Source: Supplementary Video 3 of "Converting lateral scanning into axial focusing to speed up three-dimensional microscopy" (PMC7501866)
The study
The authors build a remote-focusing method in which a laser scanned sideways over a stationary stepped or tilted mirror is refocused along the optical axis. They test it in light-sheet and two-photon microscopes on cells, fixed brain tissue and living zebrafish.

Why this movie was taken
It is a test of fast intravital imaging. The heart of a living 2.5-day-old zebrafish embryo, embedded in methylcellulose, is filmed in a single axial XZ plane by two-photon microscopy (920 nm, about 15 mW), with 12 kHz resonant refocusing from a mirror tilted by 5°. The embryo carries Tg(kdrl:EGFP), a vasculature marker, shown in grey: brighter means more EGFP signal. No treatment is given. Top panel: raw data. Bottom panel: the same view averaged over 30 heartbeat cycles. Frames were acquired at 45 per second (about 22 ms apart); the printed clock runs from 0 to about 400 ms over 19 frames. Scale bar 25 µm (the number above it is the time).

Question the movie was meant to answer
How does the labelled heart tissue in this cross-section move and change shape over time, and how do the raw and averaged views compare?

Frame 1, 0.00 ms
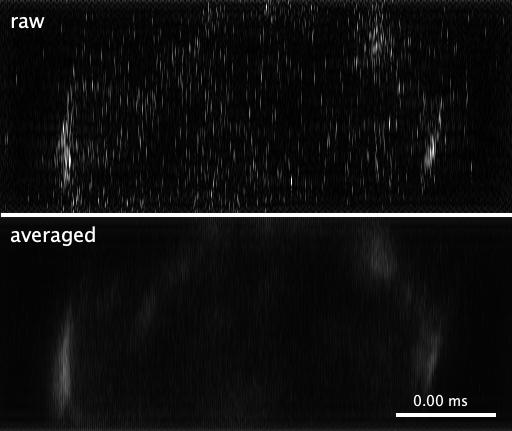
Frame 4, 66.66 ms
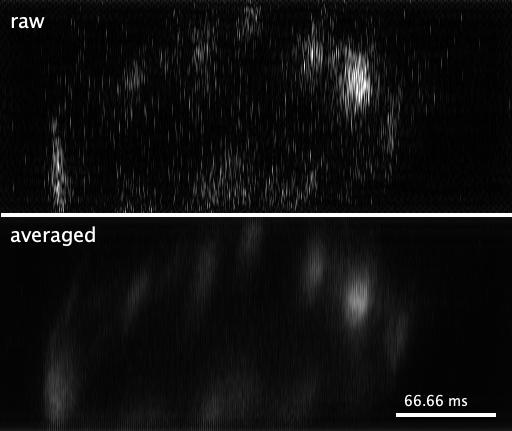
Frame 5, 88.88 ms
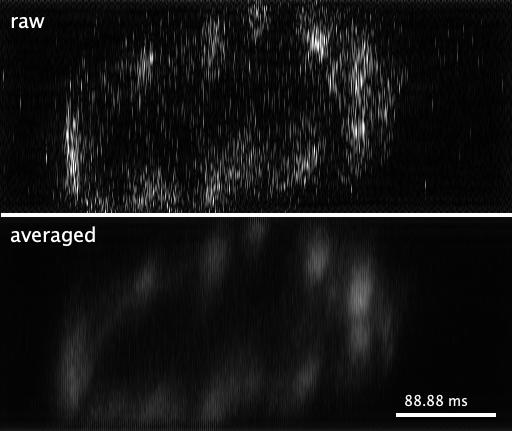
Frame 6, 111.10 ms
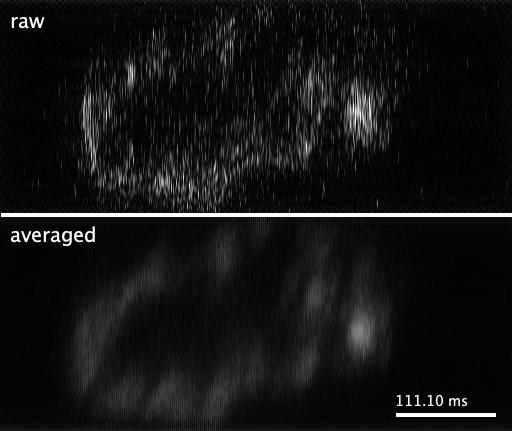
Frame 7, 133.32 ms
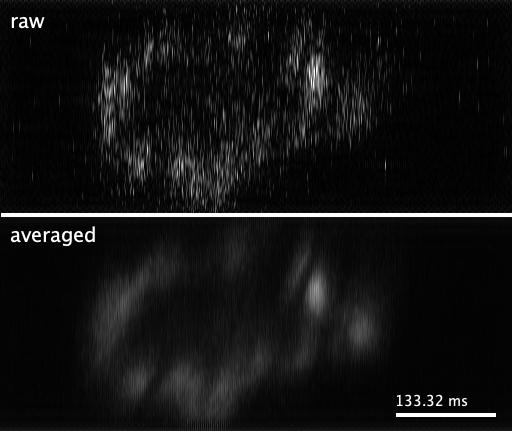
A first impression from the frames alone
The two sides move in sequence: the right wall comes in first while the left wall slips outward, then the left wall does the squeezing. Seen: from 0 to 44 ms the right wall moves inward by several micrometres while the left wall moves outward by about 3 µm and deeper. From about 67-89 ms the left wall reverses and moves inward at about 4-5 µm per frame for most of the squeeze. Inference: this could be regional activation delay, with the early side pushing blood and briefly stretching a side that is not yet active. It could also be late filling from a neighbouring chamber, or the whole heart shifting one way and then the other. The notes treat the early part mainly as a shift; a pre-stretch of the late side is not considered there. Established: excitation in the embryonic zebrafish heart spreads as an ordered wave, so a delay is plausible, but no electrical or muscle signal is shown.

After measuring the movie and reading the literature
Fish heart swings sideways as its squeeze begins
As the squeeze begins, one side of this embryonic fish heart section slips outward while the other moves in, mostly because the whole section shifts and tilts; there is no clear sign that one wall stretches the other, though this single slice cannot rule that out.

What was not tested comes first. There is no fixed landmark, no volumetric strain and no calcium or voltage signal, and only one raw cycle of one section of one heart is supplied. Claims about cause remain inference.

The opposite early motion is real in both panels. From frame 1 to 3 the left wall moves outward by 3.5-4.4 µm and deeper, while the right moves inward by 6-7 µm and shallower; the left then reverses. Fig. 5i shows the left overshoot in 3 of 3 raw cycles.

Its best explanation is mainly a shift of the whole section. A leftward shift of 4.6-6.6 µm is the largest improvement in the frame 1 to 3 fit in 2 of 2 panels. Rotation adds little in the averaged panel and more in the raw one, and its size is uncertain (2.6-8.3°). Shortening is about 3%. Much image change stays unexplained, so curved-wall slide or local deformation is not excluded. The averaged width rises by 1.5 µm between frames 1 and 2 while raw width falls.

'The left wall does the squeezing' is wrong. Between frames 3 and 9 the edges move in by 24.5 µm (left) and 22.8 µm (right), or 22.0 each in the average. After frame 9 width is nearly constant while the section moves 8.75 µm right, and a shift alone raises raw correlation from 0.73 to 0.95.

Video 5 gives a mirrored case with a complication. Over frames 44-48, 4 of 4 chosen right cells move outward and 4 of 4 left cells inward, at almost equal speed, as in a shift. Before that the right side was still moving out and the chord was lengthening (4.6 px over frames 36-44). Late filling followed by a swing fits there, and translation alone does not. These tracks were selected by hand; an earlier affine fit with jumping tracks is withdrawn.

Timing direction needs care. The movie's kymograph resembles Fig. 5i only when reversed. The text reports fast contraction and slow relaxation, whereas Videos 3 and 5 show fast dilation, Video 4 runs in the same direction as Video 5, and two papers report fast relaxation or rapid diastole. A flipped figure axis is likely, not proven.

The nearest opened paper, PMC8284633, already describes ordered apex-first contraction and rotational relaxation at 3-5 dpf. What remains is a small measured overshoot in one section: ordinary, and not evidence of pre-stretch.

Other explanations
1. Late filling from a neighbouring chamber, then contraction (about 35% that it contributes). For: Video 5's right side moves outward before the left side starts inward, with a lengthening chord. Against in the main movie: raw width falls and averaged width rises only once, by 1.5 µm.
2. Regional activation delay with pre-stretch of the late side (about 8%). For: left reversal lags the first right motion by about 2-3 frames; ordered excitation is known; Video 5's chord lengthening is also compatible. Against: no clear chord lengthening in the main movie; both walls contribute almost equally over frames 3-9. Arc-length strain of the left wall was not measurable.
3. Directional contraction without pre-stretch, added to the swing (about 40% contribution). Published precedent; inseparable here.
4. Through-plane slide of a curved wall (about 30% contribution). New nuclei appear and brightest points slide; untestable in one plane.
5. Noise, averaging or scan skew (under 5%). Raw and averaged agree; frames 19 and 1 correlate 0.96.
6. Movie runs backwards (about 10%). My kymograph matches Fig. 5i by eye only when reversed. Videos 4 and 5 agree with each other in direction, and literature favours fast relaxation, so a flipped figure axis is more likely. If the movie were reversed, this event would be late filling. (Contributions are not exclusive.)

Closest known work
Nearest: PMC8284633 (passages opened): 3-5 dpf zebrafish ventricle; contraction propagates from the apex, relaxation moves rotationally toward the atrium, systole steady and diastole rapid. Same: ordered, rotating, asymmetric beat. Left as new: only a measured outward overshoot of one endocardial edge in an XZ section at 2.5 dpf, in one heart.
PMC2291041: relaxation faster than contraction at 2-5 dpf; one wall region.
PMC8771564: mentions lateral chamber movement; no wall sequence in passages read.
PMC5747520 and PMC4161048: ordered excitation, rapid spread across the ventricle; no motion.
PMC10283270, PMC13312083, PMC3751826, PMC5679653: cell or wall tracking; no matching overshoot in passages read.

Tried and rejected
Profile edges at 50% of maximum failed on dim averaged frames. Right-streak tracking is invalid after frame 4. Dense flow in Video 5 was noisy. The first Video 5 affine fit, with its 5-6° rotation, is withdrawn: several tracks jumped. It was replaced by 8 hand-picked, smoothly moving tracks, a selected set. 'Translation explains everything' was rejected because Video 5's chord lengthens first. Equal importance of rotation was rejected: in the averaged panel it adds little to the shift (0.73 to 0.76). One script failed.

